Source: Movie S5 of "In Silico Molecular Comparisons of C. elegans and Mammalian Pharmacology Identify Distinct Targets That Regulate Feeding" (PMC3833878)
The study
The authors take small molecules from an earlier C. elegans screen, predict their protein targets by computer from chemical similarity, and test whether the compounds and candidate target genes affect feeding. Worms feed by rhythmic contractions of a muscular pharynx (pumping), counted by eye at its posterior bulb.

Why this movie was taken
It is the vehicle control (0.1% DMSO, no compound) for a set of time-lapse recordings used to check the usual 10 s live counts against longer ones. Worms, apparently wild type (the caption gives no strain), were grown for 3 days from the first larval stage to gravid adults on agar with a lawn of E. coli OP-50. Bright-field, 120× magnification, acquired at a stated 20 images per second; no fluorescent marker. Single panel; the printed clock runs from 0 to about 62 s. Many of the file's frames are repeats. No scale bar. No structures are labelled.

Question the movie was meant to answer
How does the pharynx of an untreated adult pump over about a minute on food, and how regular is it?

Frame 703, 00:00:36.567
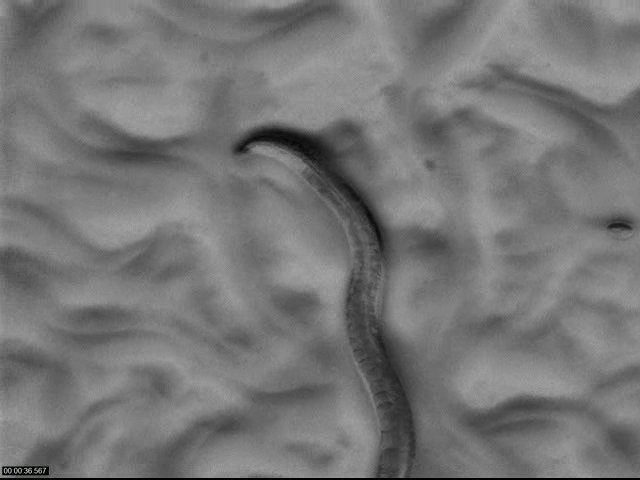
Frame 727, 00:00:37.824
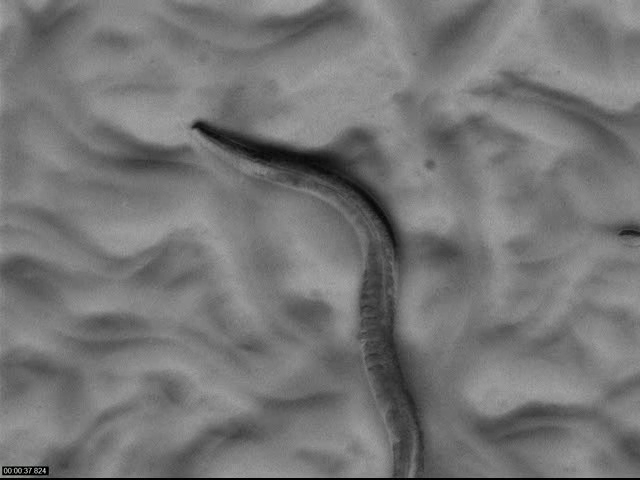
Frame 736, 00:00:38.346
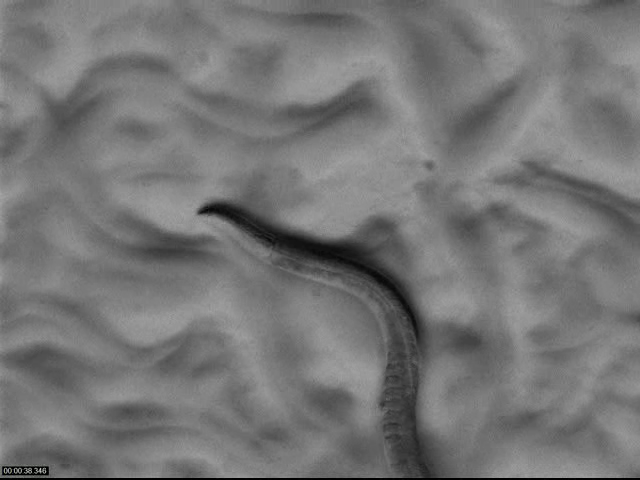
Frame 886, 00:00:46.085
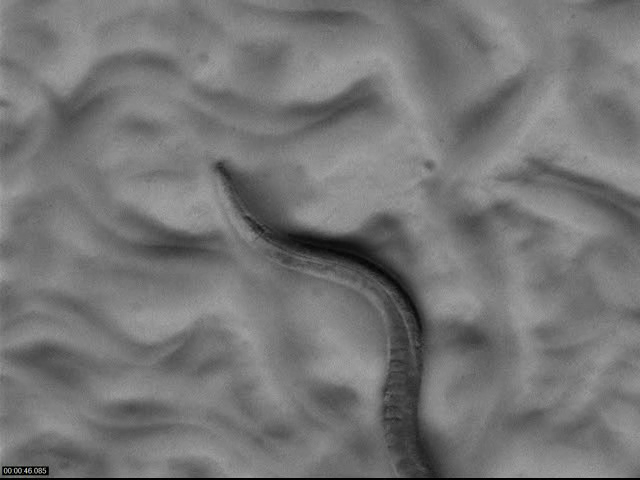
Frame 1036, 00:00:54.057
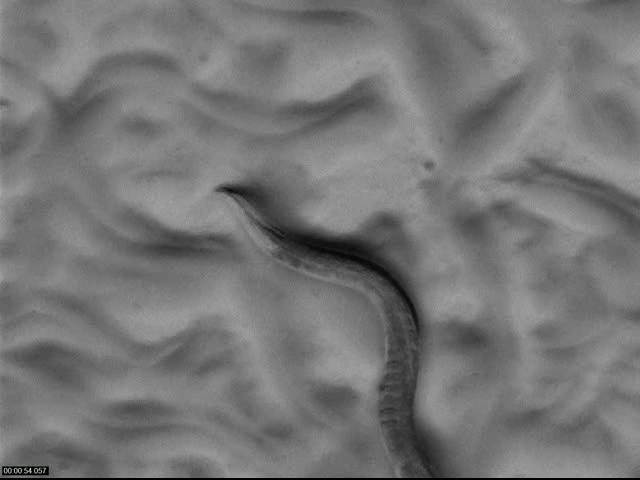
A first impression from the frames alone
The nose keeps casting at about one hook per second while the body moves backward. Seen in frames: the pharynx–intestine junction slips back by about two body widths between about 46 and 50 s, yet inner hooks of the nose recur at about 46.8, 47.5, 48.7 and 49.9 s, close to the rhythm before and after. Established knowledge: in touch-evoked reversals, tyramine from RIM suppresses head oscillations during backing. Inference: this small on-food reversal may run without that tyramine signal, so the body reverses while the head keeps its own oscillator. That would make it a different kind of event from an escape-type reversal, and fits its failure to redirect the worm.

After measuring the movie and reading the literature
Nose keeps swinging during a worm's small retreats
One control worm on food went on swinging its nose from side to side during each of its three small, jerky retreats, although only two of the four nose hooks listed for the third retreat came while the body was really backing up.

The tests that the interpretation needs, tyramine or LGC-55 mutants and imaging of RIM and head motor neurons, cannot be run on this movie. Whether the retreat lacks a tyramine signal is therefore untested.

What is seen is narrower than described. With the stage still, the nose makes inner hooks at 46.8, 47.5, 48.7 and 50.0 s, all four as listed, in a rhythm that runs on into rest, forward return and dwelling. The body, however, backs only from about 45.7 to 48.4 s, and in steps: 43 px/s, a lull of about 4, then 29 and 17 px/s. So two of the four hooks come during net backing, the first in a fading slide, the second formed in the lull just before the next step. The other two come after the intestine has stopped, although the pharynx region slips a little longer.

This suggested that hooks are confined to lulls. That stronger claim did not hold. Mean speed at inner peaks (4.2 px/s) was below the bout mean (6.8), but 28% of circular shifts were as low. In the second retreat a clear bend came at 65 px/s, and in the first and third outward bends occur during fast backing. Equally, true independence of head and body is not shown: fast steps accompany outward swings, which could be partly passive.

Swing amplitude in backing (6.7 degrees) did not fall below dwelling (5.4) but was about half that of the forward return (12.1). Head swings occurred in three of three retreats of this worm, so the third is not special. In two retreats from drug-treated movies the head looked straighter; this counts against generality, though treatment is confounded.

The likeliest account is ordinary roughly 1 Hz casting of a nearly dwelling worm that carries on through a small stepped retreat. The nearest paper, PMC7014571, describes such casts, their dependence on slow on-food states, and says none occur during reversals. Suppression of head movements by tyramine is established for touch-evoked escape (PMC4562599, PMC8932558). A small on-food retreat with persisting head swings is thus a mild exception in one animal. It could also be passive bending, or casts that belong to pauses.

The source paper reports and plots only pumping (text; Figures S4, 3 and S6). Left open: whether wild-type worms in general keep casting in short on-food reversals, and whether backward steps start at a set head phase.

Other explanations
1. Casting confined to pauses, switched off while truly backing: about 15%. For: 2 of 4 hooks follow the stop and one forms in the lull; retreat 1 bends at 2 px/s. Against: hook 1 at 11 px/s, outward bends at 37-56 px/s, retreat 2 bend at 65 px/s; shift test 0.28.
2. Passive swing or the head end of the backward body wave: about 20%. For: outward swings accompany fast steps (883-889, 913-923, 287-291). Against: the rhythm goes on at rest, where nothing drags the head.
3. A retreat lacking the tyramine signal, hence a different class of event from escape: about 5% as demonstrated by this movie; biologically possible. No test can be run here. As a feature special to the third retreat it is contradicted by 3 of 3 retreats showing swings.
4. Stage, splice or compression artefact: <2%.

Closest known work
Nearest: PMC7014571 (opened). About 1 Hz SMD-driven head casts, commoner in dwelling; states that during reversals no head-casts occurred. Same: rhythm and slow on-food setting. Differs: swings run through small stepped retreats here, in one worm.
PMC4562599 (opened): tyramine and LGC-55 suppress head movements in touch escape; channel-switched animals make 'ratchety', pausing reversals.
PMC8932558 (opened): suppression described for long touch-evoked reversals.
PMC8570696 (opened): short pure reversals differ from reversal-omegas; says RIM suppresses head oscillations during reversals.
PMC3614513 (opened): short reversals redirect little; tdc-1 or RIM-ablated worms fail to suppress head movements.
Left as new: only a single-animal example of head swings during small spontaneous on-food retreats; none of the passages read measures that case.

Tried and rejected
Hooks confined to pauses: rejected as a firm claim (shift test 0.28; outer peaks 11.2 px/s, 19% of shifts as high; counter-example at frame 577). Correlation of head angle with speed was weak (-0.34 backing, -0.39 forward), over two to three cycles. Median background subtraction did not isolate the head, so tips are hand-picked and unblinded. Lag-3 tracking failed in the fast step (correlation 0.27); lag 1 gave >=0.81 in retreat 3, but only 0.60 and 0.56 at worst in retreats 1 and 2. Head angles in retreats 1 and 2 were judged by eye. First montage call failed, redone. Needed and impossible here: wild type against tdc-1 or lgc-55, RIM/SMD imaging, many untreated worms.

